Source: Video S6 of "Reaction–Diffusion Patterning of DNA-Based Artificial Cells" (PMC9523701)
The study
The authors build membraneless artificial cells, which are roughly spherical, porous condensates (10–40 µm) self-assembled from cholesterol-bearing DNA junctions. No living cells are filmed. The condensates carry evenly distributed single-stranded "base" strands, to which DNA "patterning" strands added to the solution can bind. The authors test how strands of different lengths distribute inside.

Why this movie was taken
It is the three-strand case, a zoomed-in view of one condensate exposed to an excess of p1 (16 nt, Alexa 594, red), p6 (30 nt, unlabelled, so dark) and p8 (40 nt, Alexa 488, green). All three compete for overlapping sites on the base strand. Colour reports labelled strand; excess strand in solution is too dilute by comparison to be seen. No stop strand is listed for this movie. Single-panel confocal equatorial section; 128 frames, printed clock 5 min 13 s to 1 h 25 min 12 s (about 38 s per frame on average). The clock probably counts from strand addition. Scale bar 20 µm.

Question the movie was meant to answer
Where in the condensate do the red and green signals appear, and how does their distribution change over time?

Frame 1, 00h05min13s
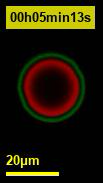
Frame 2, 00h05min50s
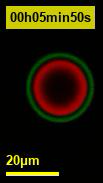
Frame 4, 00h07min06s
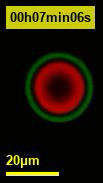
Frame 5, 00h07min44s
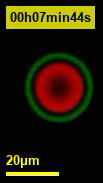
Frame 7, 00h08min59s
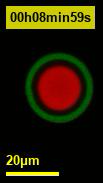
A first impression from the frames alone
P1 loads free sites with a broad, graded front, whereas the displacement fronts that follow are sharp. Seen: in frames 1-5 p1 fades over several micrometres toward the core, while its outer rim and the p8 edge are only about a micrometre wide in the same images, so blur cannot explain the difference. Established: simple hybridization to dense free sites is usually faster than toehold-mediated displacement, and irreversible, saturable capture should give a self-sharpening front. The observed order is the reverse of that expectation. Inference: p1 capture may be slow or effectively reversible compared with its diffusion, for example through hindered or folded base strands, p1-p1 exchange that lets p1 hop inward, or unseen p6 already holding some core sites. The notes say the p1-only movie fills in a similar graded way, which argues against p6 as the sole cause. The sharp fronts would then resemble the self-sharpening boundaries of displacement chromatography.

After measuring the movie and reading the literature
Short DNA fills the droplet with blurrier front
In all seven droplets measured, the short red DNA strand spread inward behind a blurry front; in the one droplet given only the long green strand, its front was sharp although it too was filling empty sites, so sharpness probably follows the strand rather than the reaction type, as the paper's own diffusion-and-binding model allows.

The reader saw that the red strand p1 fades gradually toward the core while its outer rim and the green p8 edge are crisp, and proposed that filling free sites makes broad fronts and displacement makes sharp ones.

The contrast is real. In S6 frames 1-5 the inner p1 front is 3.6-4.5 µm wide and its outer rim 1.3-1.9 µm. The inner front is broad in 7 of 7 condensates from five movies, and wider than the p8 edge in 5 of 5 showing both. One early rim measurement goes the other way: S10 condensate 2, frame 1, which touches a neighbour. Optical blur cannot make the difference, since the rim is sharp in the same channel.

The generalisation does not hold. p8 alone fills empty sites with a sharp front, 1.5-2.6 µm, similar to p8 displacing p1. This decisive control is one condensate; Fig. S4 maps five more that I viewed but did not measure. Displacement rims are also not always sharp: the p6/p1 rim reaches 3.2 µm by frame 11 and the five-strand rim 3.65 µm.

The simplest account is finite-rate capture: a strand penetrates about sqrt(D/(kon*b0)) past the filled zone. An irreversible model fits p1's inner profiles in S6 with rms 0.017; forcing solution-like kon=1e6 gives 0.170, and reversibility or slow sites add nothing. The fitted length is 1.1-1.5 µm for p1 and 0.36-0.50 µm for p8.

Several results limit this. My three-strand fit matches the inner front but not the rim's broadening, and shifts D and kon more than two-fold, so only the length is well constrained. p8-only fits are poor, even with a free lag. My one-strand fits make p1 binding slower than p8's, the reverse of the paper's fits. So whether p1's front is broad through faster diffusion or slower binding is unresolved; the reader's phrase 'slow compared with its diffusion' survives, while hopping, dark p6 and chromatography-like sharpening are not needed. p1-only fronts also widen more than modelled.

The source paper shows and models these fronts (Figs 1e, 2, S3-S6), gives ten-fold different D with similar kon, and says kon governs front sharpness. I found no explicit width comparison. Ballistic fronts in other DNA condensates (PMC12373509) are not required here.

Seen: widths. Inferred: mechanism. Untested: FRAP, concentration series, p1-p1 exchange. Verdict: a real contrast, wrongly generalised, and largely covered by the paper.

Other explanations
1. Reaction type sets sharpness (capture broad, displacement self-sharpening). For: the two correlate in early S6, S4, S8 and S10 frames. Against: p8 on free sites is as sharp (S2, one condensate) and displacement rims widen to about 3 µm. That widening does not fit my simple displacement model either, so it is unexplained. 0.05.
2. p1 binds unusually slowly (hindered or folded base). For: my one-strand fits give p1 kon about 8e3 /M/s vs 2e4-8e4 for p8; a slow-site class lowers S12 rms 0.034 to 0.026. Against: the paper's fits (N=33 and 29) give p1 slightly faster; in S6 the slow-site fit shrinks to 1% with no gain. 0.10 as separate cause.
3. Reversibility or p1-p1 exchange. For: S12 rms 0.034 to 0.026 with Kd 0.13 µM. Against: koff goes to zero in S6; at least 14 bp; stopped patterns stay for hours. Exchange itself not modelled. 0.03.
4. p6 pre-occupying the core. Against: broad front in S4 (2 condensates) and S12 (1) with no p6. 0.01.
5. Optics or shape. Against: 1.3 µm rim in the same channel; sector widths unchanged. Inflates values near the centre. 0.01.

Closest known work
PMC9523701 (source; opened in passages and figures) is nearest: same fronts, model and rates. Left as new: only the width table and the explicit p1-versus-p8 contrast.
PMC12373509, Ballistic diffusion fronts in biomolecular condensates (opened in passages): complementary strands invade DNA condensates with an ultrasharp, linear front; front width measured. Differs: swelling, arrested-to-dynamic transition and accumulation at the front; here front positions also fit diffusion plus entry resistance.
PMC8293047, oligonucleotide capture and displacement in DNA-PEG gels (opened in passages): no travelling-front widths in what I read.
PMC10836684 (opened in passages): light-patterned DNA hydrogels; not close.
Antibody penetration papers: search hits only, not opened.

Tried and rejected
Ellipticity, chroma subsampling and saturation as causes. kon=1e6 for p1 (rms 0.151-0.170). Slow sites and reversibility: unnecessary in S6, small gain in S12; fast reversible binding fits S12 worse (0.097). For p8 alone kon=1e6 is hardly worse than the free fit (0.129 vs 0.120), so its kon is poorly set. Ballistic p8 front: near-linear in S6 (0.284 µm/min, rms 0.05 µm) but diffusion plus entry also fits (rms 0.18 min); in S2 that fit leaves 0.94 min unless a lag is freed. Three-strand fit: reproduces the inner front, not the rim broadening. First script failed.

